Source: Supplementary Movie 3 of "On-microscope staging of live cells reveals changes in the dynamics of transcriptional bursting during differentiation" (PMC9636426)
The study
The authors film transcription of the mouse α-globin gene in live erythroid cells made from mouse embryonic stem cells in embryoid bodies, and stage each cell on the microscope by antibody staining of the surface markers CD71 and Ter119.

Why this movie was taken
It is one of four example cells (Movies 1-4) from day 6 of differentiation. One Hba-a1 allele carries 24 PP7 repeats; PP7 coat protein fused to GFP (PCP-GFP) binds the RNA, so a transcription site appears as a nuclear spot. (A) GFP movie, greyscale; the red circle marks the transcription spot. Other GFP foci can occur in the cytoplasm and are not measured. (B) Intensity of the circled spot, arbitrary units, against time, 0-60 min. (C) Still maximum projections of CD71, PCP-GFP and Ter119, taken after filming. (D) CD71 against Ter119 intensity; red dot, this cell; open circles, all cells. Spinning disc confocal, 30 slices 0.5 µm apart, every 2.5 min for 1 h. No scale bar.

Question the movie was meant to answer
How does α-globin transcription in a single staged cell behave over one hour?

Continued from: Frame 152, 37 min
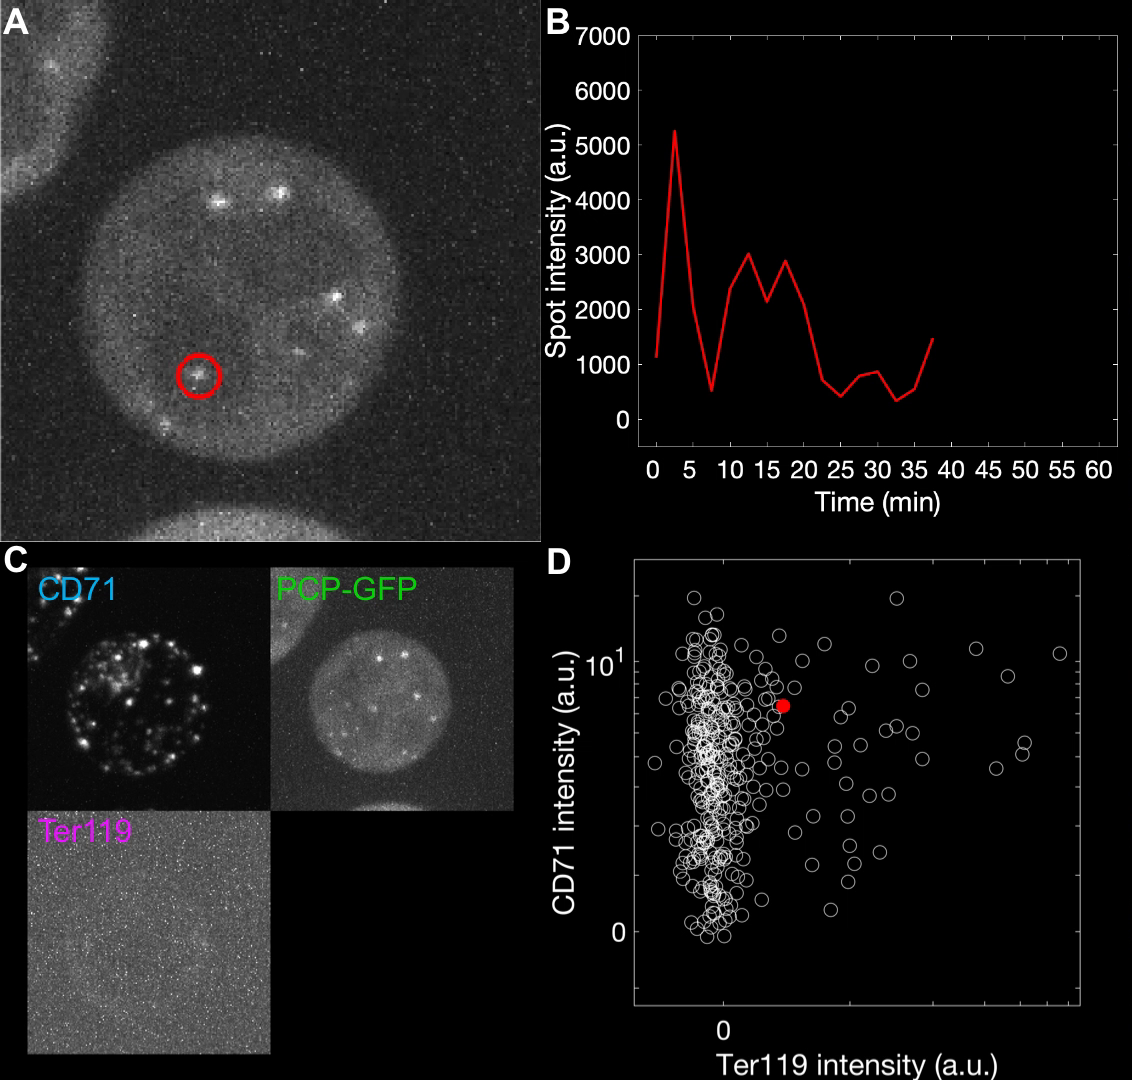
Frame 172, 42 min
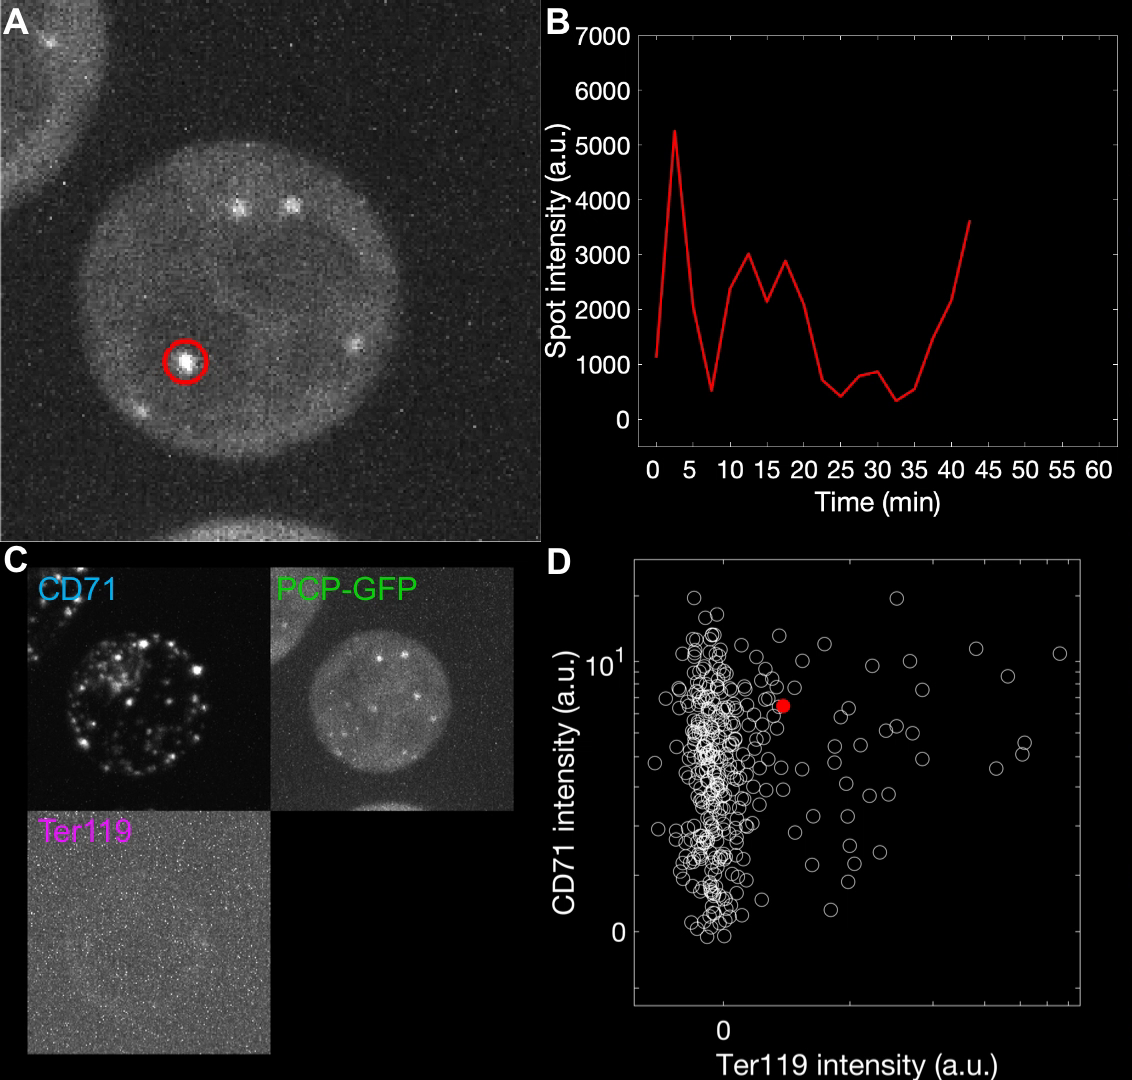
The α-globin allele has entered a full third pulse. Nascent RNA climbs from about 1,480 to 2,150 and then 3,600 units, passing the top of the second pulse (3,000) but not the first (5,200), and the site becomes compact and the brightest focus in the cell. This settles the earlier doubt: it was not a brief cluster of starts.

The rise has lasted about 10 min, and its latest step (about 1,470) is the steepest. If transcripts leave within minutes, constant loading should have levelled off by now, so polymerases are probably starting more and more often. Slower release could contribute. My earlier suggestion of sparse starts fits only the beginning, and a long pause evidently does not limit the next pulse to weak output.

Better focus cannot explain the gain, because one of the side pair disappears while the gene brightens. The gene and remaining peripheral foci shift in the same rotational sense, so the cell probably turned slightly, with little independent movement of the gene.

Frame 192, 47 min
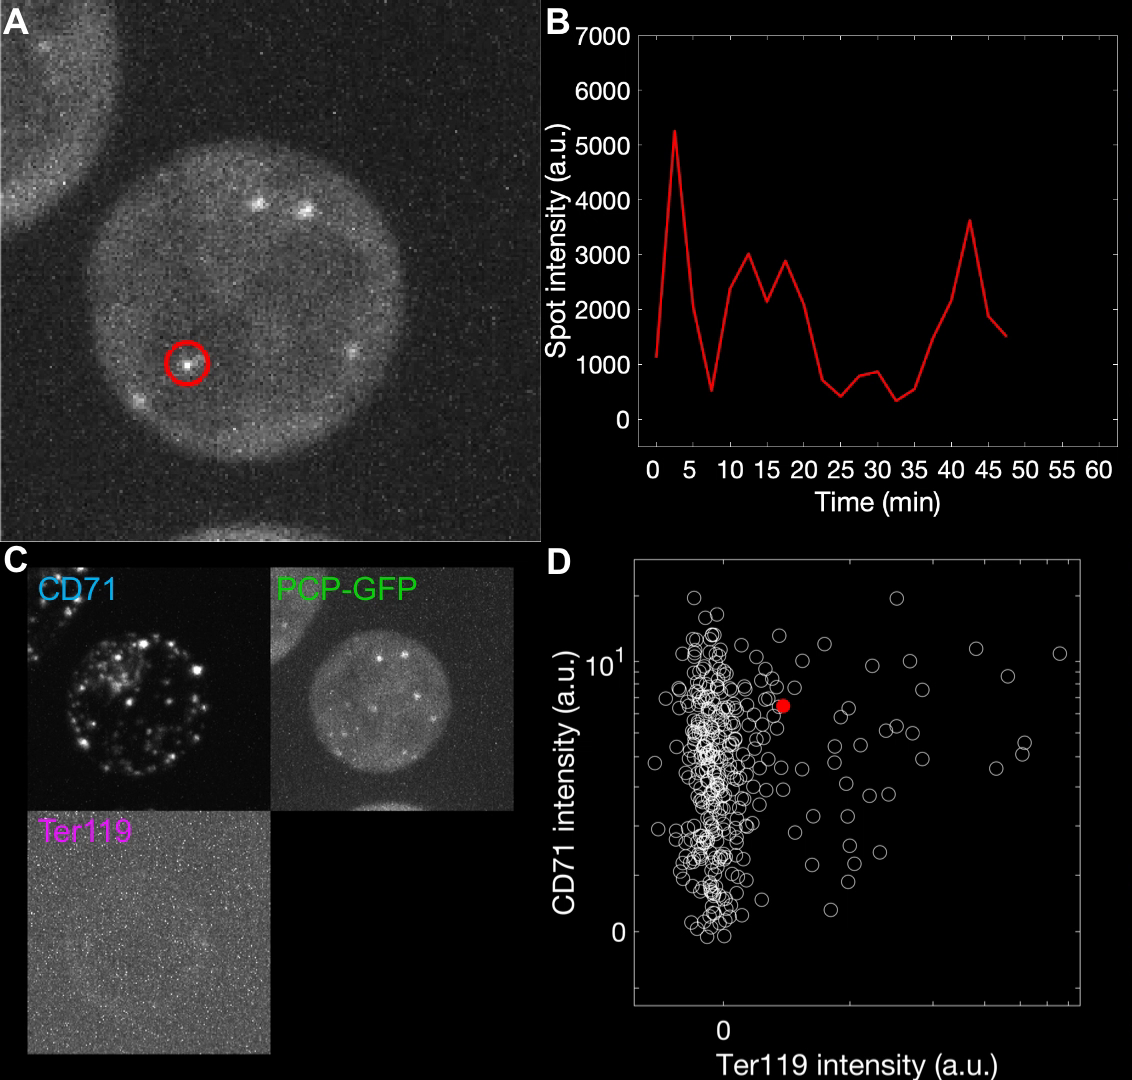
The α-globin allele has passed the peak of its third pulse, but it is not emptying as it did before. Nascent RNA roughly halves, from about 3,600 to 1,900 units at 45 min, then slips only about 20% further, to 1,500, leaving a small, sharp focus. When the first two pulses ended, the site lost about 60-75% per step. If release is equally quick now, initiation alone could not have stopped: the last sample should have fallen to about 500-750. Polymerases are therefore probably still starting, at a lower rate than at the peak. A few transcripts that are slow to leave could look similar.

The accelerating rise was thus not sustained, and the build-up took longer than the first drop. Weak signal flanks the core at both later times; it could be RNA just leaving, a loosened locus or movement during imaging. The peripheral foci persist, so the decline belongs mainly to the gene. The next samples should separate a lower plateau from a slow shutdown.

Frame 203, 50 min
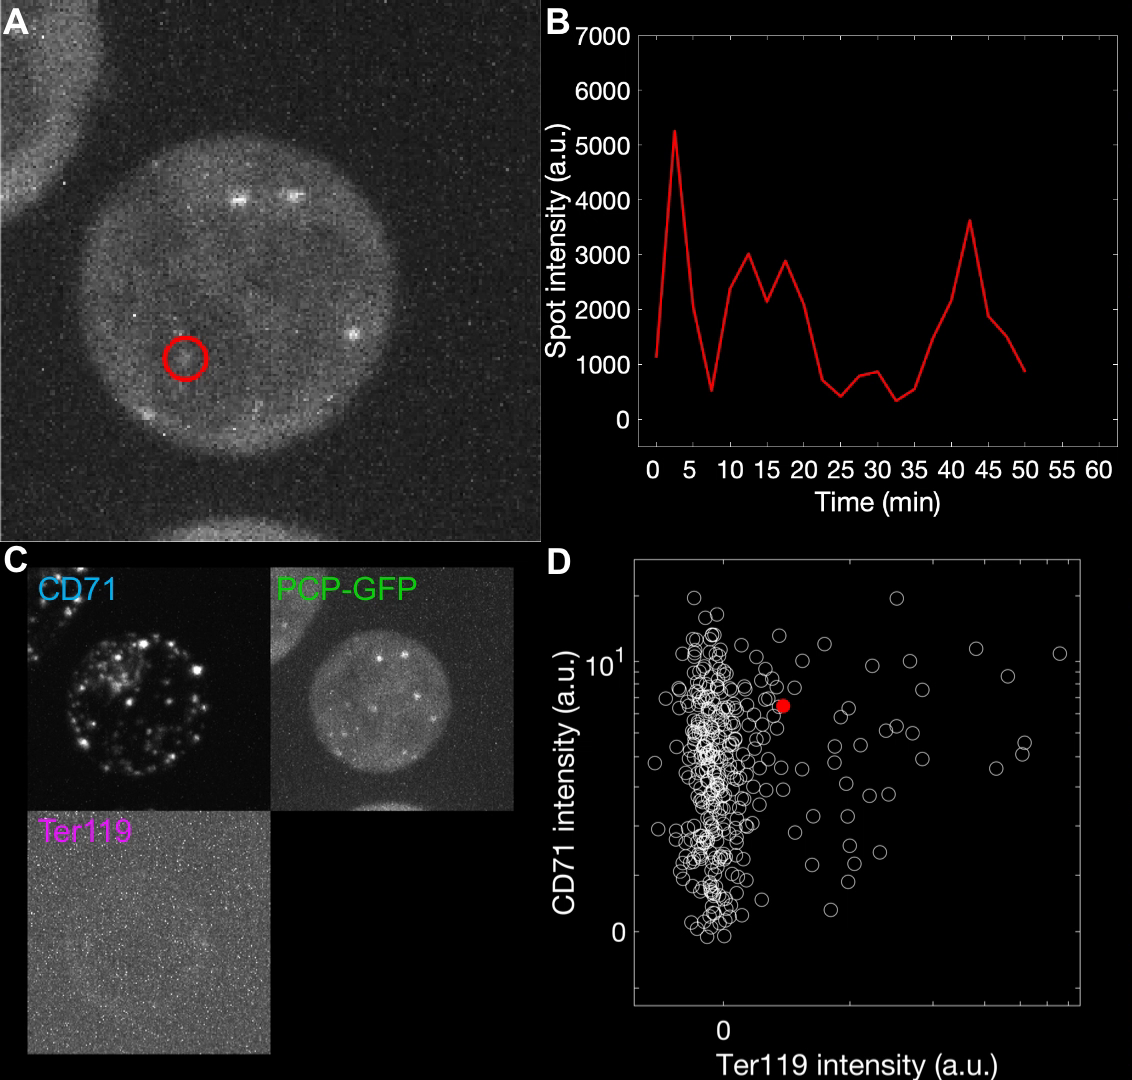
The α-globin allele is winding down its third pulse, which favours a slow shutdown over a lower plateau. Nascent RNA falls another 40% or so, from about 1,500 to 870 units, and the sharp focus gives way to a faint, diffuse smudge in the nucleus. This is the level of the weak signal at 27.5-30 min and above the emptiest readings (330-420), so a few transcripts may remain or an occasional polymerase may still be starting.

The site has taken 7.5 min to lose about three-quarters of its peak signal, whereas after the first peak it lost 90% in 5 min. Initiation therefore probably tapered off, with some polymerases starting during the decline, instead of stopping at once. Slower release of the last RNAs would look similar. Pulses may thus end in different ways, a revision of my earlier view that they clear alike.

The upper pair of peripheral foci persists and another at the cell edge brightens, so bleaching or general focus loss is unlikely.

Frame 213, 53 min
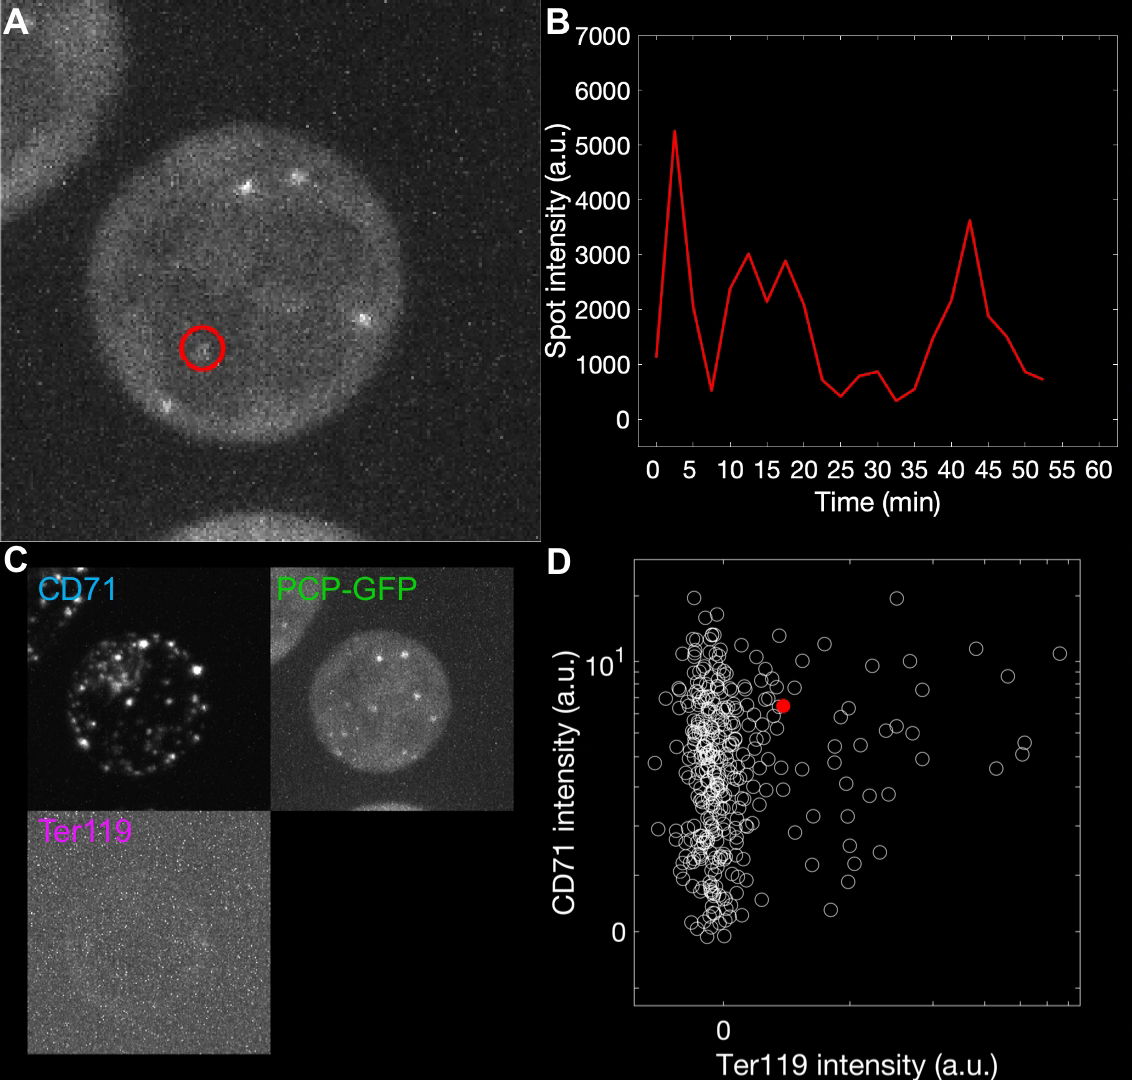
The α-globin allele has slipped back into its low state with little further change: nascent RNA eases from about 870 to 720 units, within measurement variation, and a faint speck remains at the gene. This is the second sample below 1,000, so the third pulse is effectively over.

The site has not fully emptied, however. It reads about twice the emptiest values (330 and 420), much as at 27.5-30 min, perhaps one or a few transcripts. If RNA left as quickly as after the first two pulses, losing 60-75% per step, the site should have fallen to about 200-350. The excess slightly favours an occasional polymerase still starting, although a slowly released RNA would look the same and noise could account for part of it.

The gene moves with the nearest peripheral focus as the cell shifts and turns slightly, and the other foci persist, so the allele's own output, rather than lost focus or tracking, probably keeps the signal low.

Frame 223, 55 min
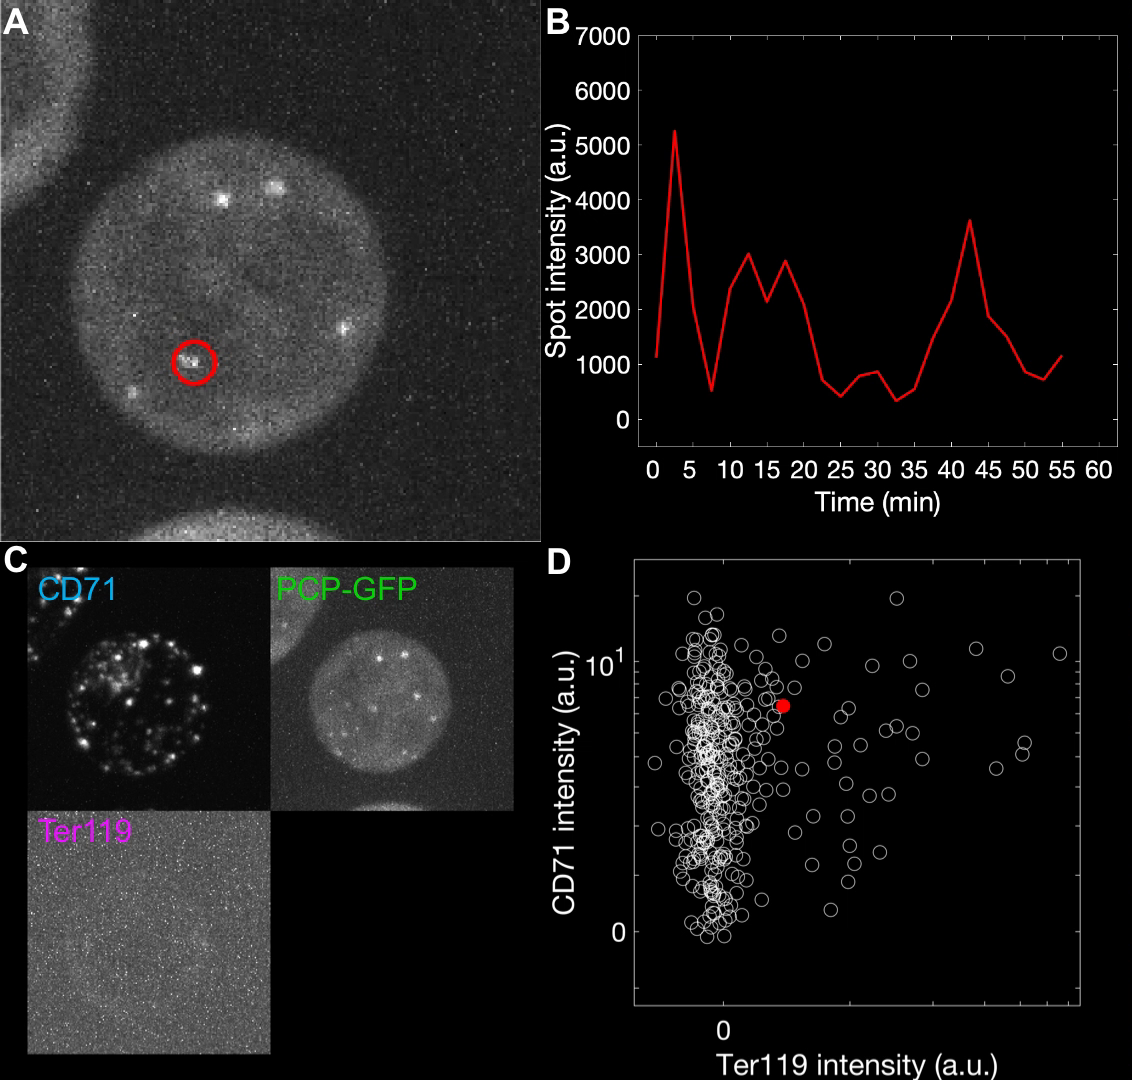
The α-globin allele is probably loading polymerases again after a short low spell. Nascent RNA rises by about 60%, from roughly 720 to 1,150 units, above the weak signal at 27.5-30 min and close to the opening level, and the faint speck becomes a distinct focus about twice as bright. Because transcripts seem to leave within minutes, a few new starts are likelier than leftovers from the third pulse, although the gain is smaller than the swings within the second. The opening level led into a surge, but this could equally be an isolated cluster of starts.

The site is again uneven, a bright core with a dimmer lobe beside it, and could be RNA leaving, a stretched locus or sister alleles.

The gene turns slightly with most peripheral foci, while the nearest one, if the same particle, has moved the opposite way along the cell edge. It no longer travels with the gene as at 53 min, which supports an independent cytoplasmic particle.

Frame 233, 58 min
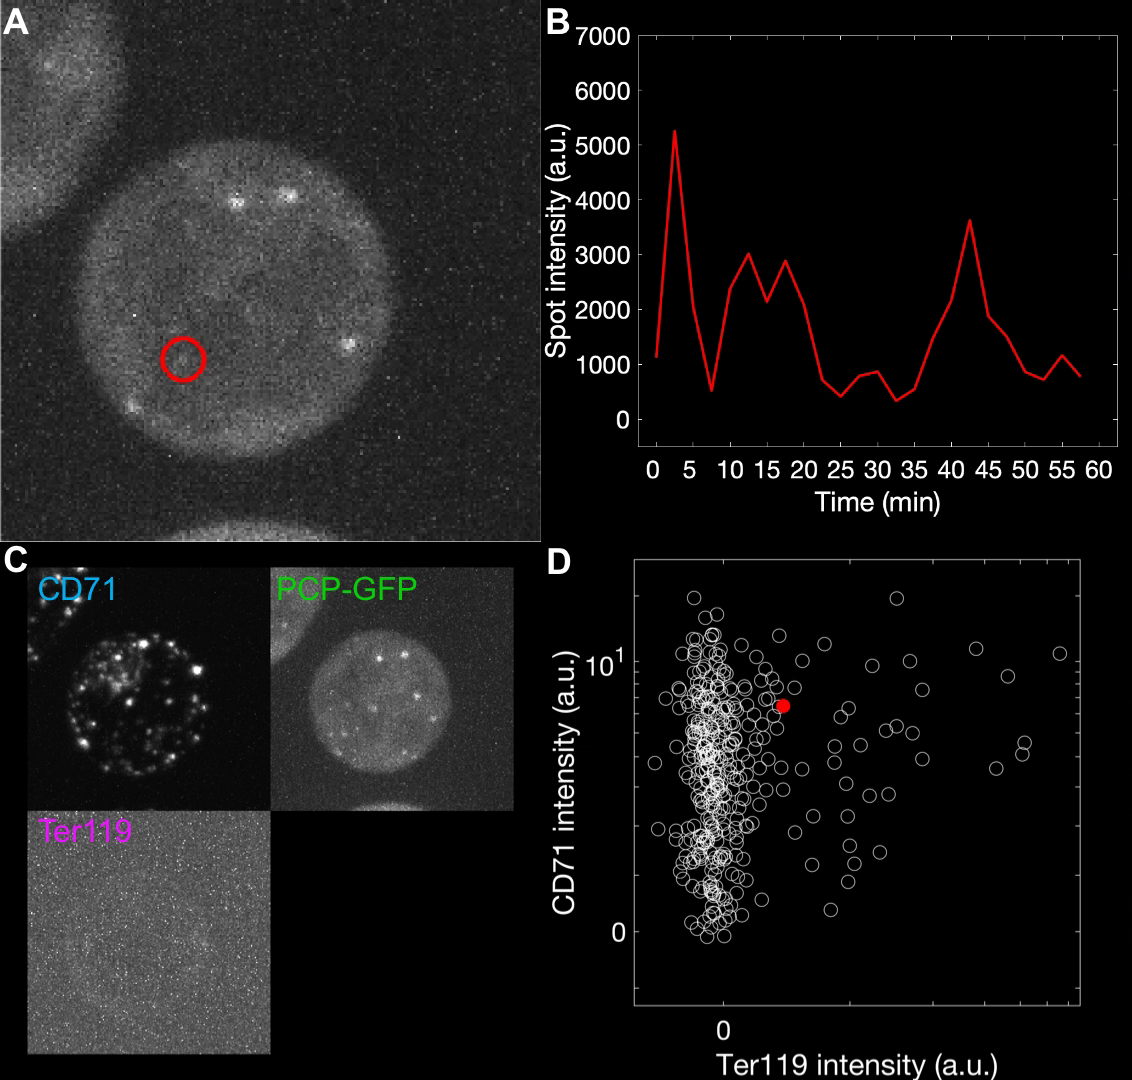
The α-globin allele did not follow its small rise with a fourth pulse. Nascent RNA falls about a third, from 1,150 to 780 units, and the uneven focus shrinks to a barely visible speck in the nucleus. The 55 min signal was therefore probably an isolated cluster of starts whose transcripts were mostly released within minutes, although the change is small enough for measurement variation to contribute. The plotted loss is smaller than the 60-75% per step seen when initiation seemed to stop, so a few new starts may have replaced some of it; but the focus itself fades more than the plot does, which leaves this open.

Since 50 min the signal has hovered at 700-1,150 without reaching the emptiest values (330 and 420), which adds some support to a leaky low state in which occasional polymerases start but repeated loading does not follow. Over nearly an hour, this allele has fired three unequal pulses separated by variable pauses.

The bright peripheral foci dim only slightly, so focus loss is unlikely to explain the whole drop. The site is now too faint to show whether its two lobes have merged.

